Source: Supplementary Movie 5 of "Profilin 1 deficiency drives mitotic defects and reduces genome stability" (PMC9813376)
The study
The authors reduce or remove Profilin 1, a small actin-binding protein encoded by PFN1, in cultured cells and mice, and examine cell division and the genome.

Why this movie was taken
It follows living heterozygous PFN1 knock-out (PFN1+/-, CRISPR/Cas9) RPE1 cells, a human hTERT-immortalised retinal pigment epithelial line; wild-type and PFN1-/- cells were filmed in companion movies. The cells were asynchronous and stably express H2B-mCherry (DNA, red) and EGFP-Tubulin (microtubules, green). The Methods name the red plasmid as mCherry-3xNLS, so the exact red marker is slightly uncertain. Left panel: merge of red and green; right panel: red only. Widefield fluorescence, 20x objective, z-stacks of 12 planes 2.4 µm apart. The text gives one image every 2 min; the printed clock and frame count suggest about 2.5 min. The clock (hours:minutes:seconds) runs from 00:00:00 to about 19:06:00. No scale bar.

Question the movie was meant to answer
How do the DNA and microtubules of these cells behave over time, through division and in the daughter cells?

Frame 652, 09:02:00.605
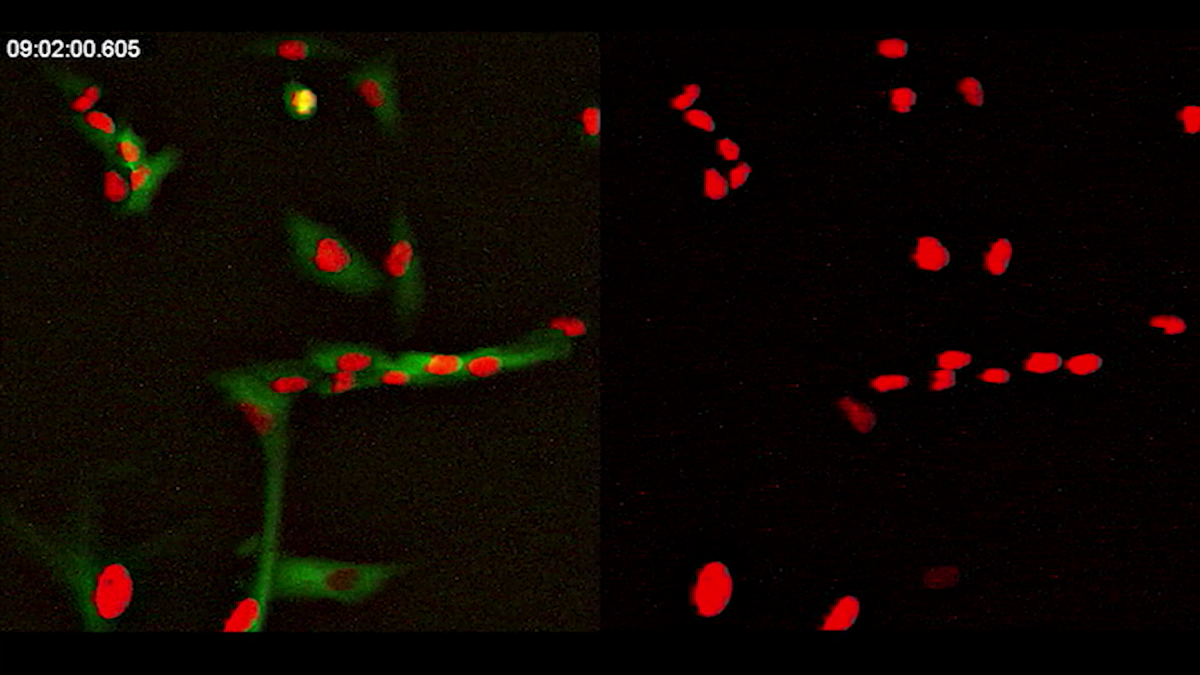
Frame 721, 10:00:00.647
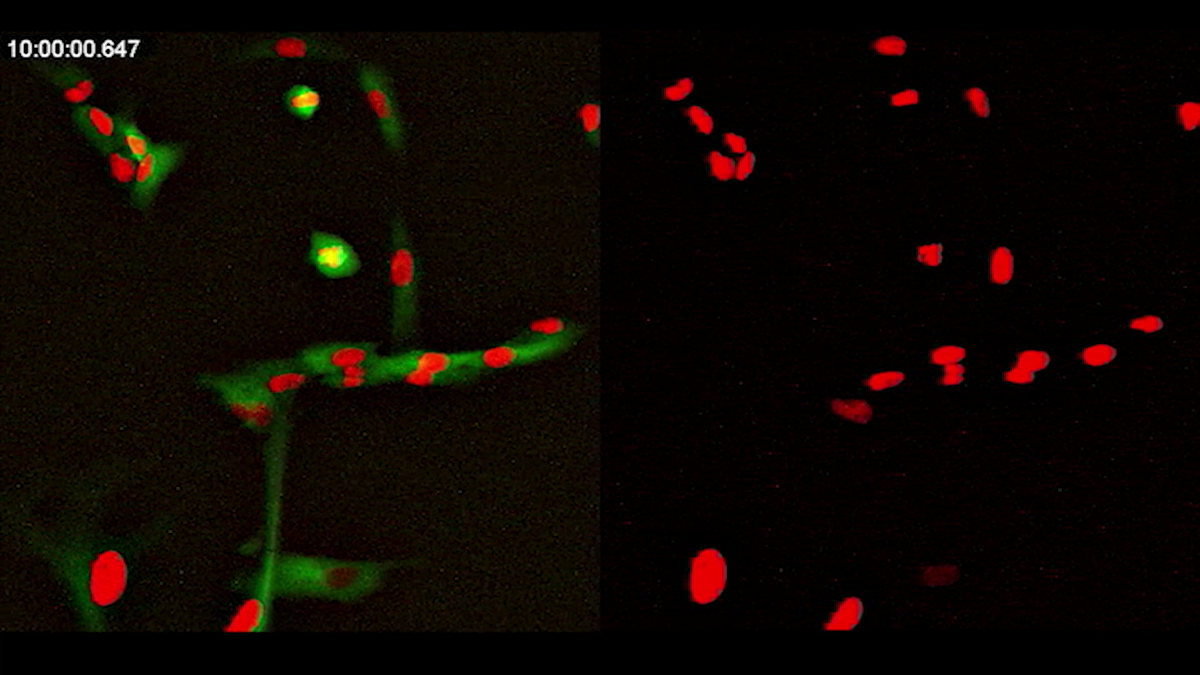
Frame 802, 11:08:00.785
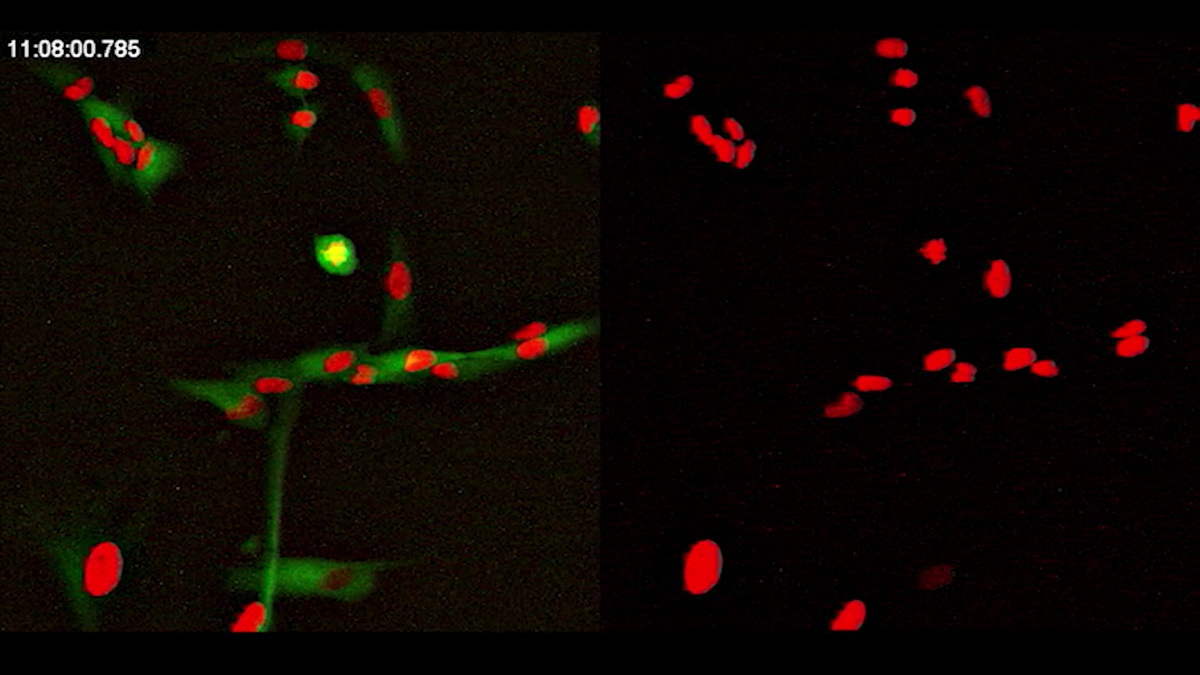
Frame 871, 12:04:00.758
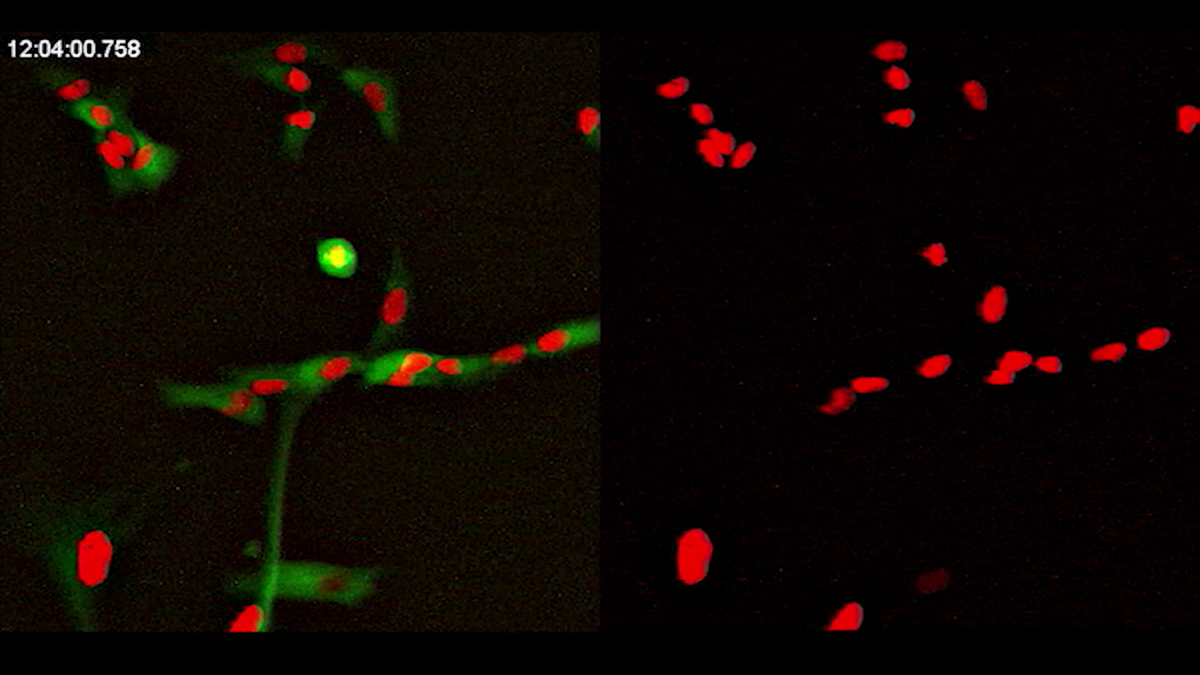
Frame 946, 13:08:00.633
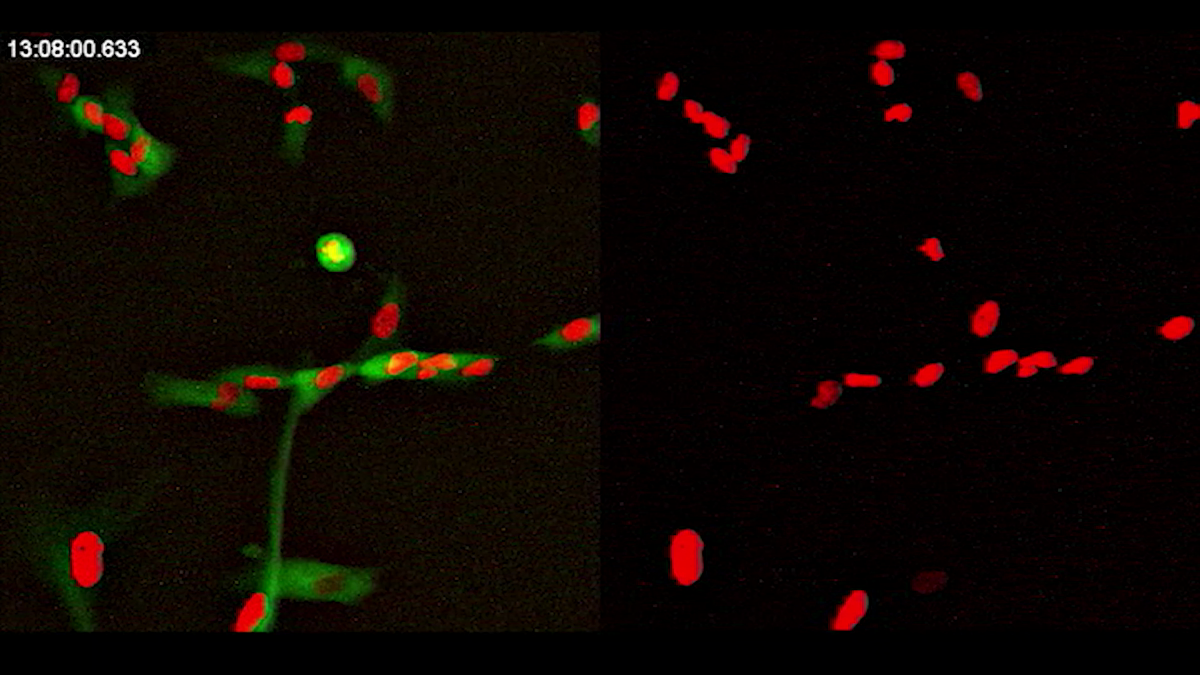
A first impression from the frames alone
A four-hour mitosis with tubulin massed over the chromosomes and no lasting plate, ending in an abrupt two-way split. Frames: from about 09:20 to 13:35 the DNA stays a small spiky clump in the middle of one dense tubulin mass. The third cell showed a short bar flanked by tubulin at 10:00, but this cell never shows that geometry for long. It then splits into two chromatin masses plus a fragment within a few images. Knowledge: a checkpoint-held cell with unseparated or clustered poles keeps chromosomes around a central aster. Inference: the spindle may have been monopolar or pseudo-bipolar for hours and then resolved late. Centrosome separation depends partly on cortical actomyosin, so reduced Profilin could slow it, but extra centrosomes or slippage fit equally well. The late split argues against simple slippage into one nucleus.

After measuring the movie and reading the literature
Four-hour mitosis real; stuck-together spindle poles not shown
One cell with reduced Profilin 1 spends just over four hours in mitosis and then splits in two with a bridge and a stray DNA fragment, as the authors' own movie caption largely says, and the idea that its spindle poles stayed together cannot be tested because the tubulin channel is over-exposed.

One cell does spend an exceptionally long time in mitosis. Tubulin invades its condensing chromosomes at about 09:16 and they part at about 13:36, some 4.3 hours. Two of two wild-type mitoses inspected in Movie 4 took about half an hour, and none of ten wild-type tracker runs exceeded 18 images, against 107 here. The split leaves a bridge, two lumpy nuclei and a DNA fragment in its own stub of cytoplasm.

The tests that would settle the cause cannot be run. There is no pole marker, no raw z-stack, no cyclin reporter, and the tubulin display is clipped for most of the delay. The 'one dense tubulin mass' is largely that clipping: saturated pixels rise from 9 to about 250 as the cell rounds.

What can be read does not support one unseparated pole. All 17 images before heavy clipping (670-718) hold at least two tubulin peaks, about 10-17 pixels apart; the caps of the neighbour's ordinary metaphase are about 11-15 apart. The DNA is a round, spiky clump until about frame 817, then a compact bar with a persistent side arm, and the split runs across it. This suits a two-ended spindle with misaligned chromosomes.

Some measurements point the other way. The brightest early focus lies near the centre of the DNA. Peak spacing narrows from about 15 to about 10 pixels, then less, as clipping sets in. The bar is loose: only a quarter of 52 later images fall below an axial ratio of 0.75, against 16 of 16 in the neighbour. I put a monopolar hold at about 0.12.

Why the delay was so long is untested. The nucleus began lobed and large, so an earlier failed division with extra centrosomes is plausible, but flat spreading also enlarges nuclei and the daughters are only modestly big. Cells whose extra poles merge late divide slowly with lagging chromosomes, and RPE1 cells held for hours fragment and re-cluster centrosomes.

Two PFN1-/- cells in Movie 6 are also delayed, one for about six hours ending in blebbing, one for about 1.6 hours with a clear plate. A long delay does not require missing poles.

The source already names this cell: delayed anaphase onset, a bridge at 13:42, a micronucleus at 15:06. Supplementary Fig. 6a prints another knock-out cell with a DNA ring around bright tubulin and a late split; Fig. 4 and Supplementary Table 1 count the defects. Left as new is only the duration in hours, far beyond Fig. 3c, in one cell.

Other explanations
1. Monopolar or unseparated poles for hours (first reader). For: round-spiky DNA for about two and a half hours, a central bright focus at 673-688, focus spacing narrowing to about 8-11 px. Against: two or more peaks in 17 of 17 early images, clipping accounts for the single mass, later bar with a perpendicular split. About 0.12.
2. Tetraploid cell with extra centrosomes after an earlier failed division. For: lobed nucleus at the start, 846-945 px before mitosis versus field medians 435-583, a third peak in some images; source reports cytokinesis failure, and 4.5% 4n in PFN1-/- versus 0.5% in wild type, which was not PFN1+/-. Against: the cell is spread flat; other non-mitotic nuclei in the field are as large; daughters of 441 and 522 px are only modestly above the final median of 404. About 0.35; compatible with the best reading.
3. Plate seen tilted or face-on in the projection. For: would look round with overlapping tubulin. Against: irregular spikes and a lasting arm. About 0.2 for part of the early hold.
4. Slippage without anaphase. Against: two masses part quickly, with a bridge. About 0.03.
5. Light damage or the fluorescent tags. For: frequent imaging. Against: 2 of 2 inspected wild-type cells, same stated protocol, divide in about half an hour. About 0.1 as a contributor.

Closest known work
Nearest: PMC9813376 (source, opened): the same cell in the caption. Left as new: only its duration in hours and the tubulin and DNA shapes measured here.
PMC2719800 (opened): colorectal cancer cells form multipolar prometaphases, stay longer in mitosis, become bipolar by pole coalescence and show lagging chromosomes. Same sequence as the possible transient-multipolar reading; different cells, no profilin, no persistent arrest.
PMC5474744 (opened): RPE1 cells held in mitosis fragment their centrosomes, strongly by 4 h, and cluster them to stay bipolar. Same line and delay length; the delay is drug-made.
PMC6395754 (opened): loss of DIAPH1 phosphorylation lets profilin 1 bind, raises cortical tension and delays anaphase (36.5 versus 21.5 min) in HeLa. Excess rather than reduced actin assembly, and a far shorter delay.
Search openings only, not opened: PMC7423972, PMC5748979.

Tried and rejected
Pole distance through the hold from green peaks: rejected, pixels clipped; the same peak finder was run on cell 3 but not on wild-type cells. Ploidy from red intensity: rejected, means sit at about 185-210 in most nuclei, so mainly area varies. Cell 1 shape in a check: wrong object, discarded. Tracker runs in a check include daughters, partial mitoses and bright interphase cells, so used only as bounds. Three-way division: rejected, the third piece carries only a small DNA fragment. My earlier wording 'clear plate throughout' for the shorter Movie 6 delay was narrowed to 'from about frame 841'.

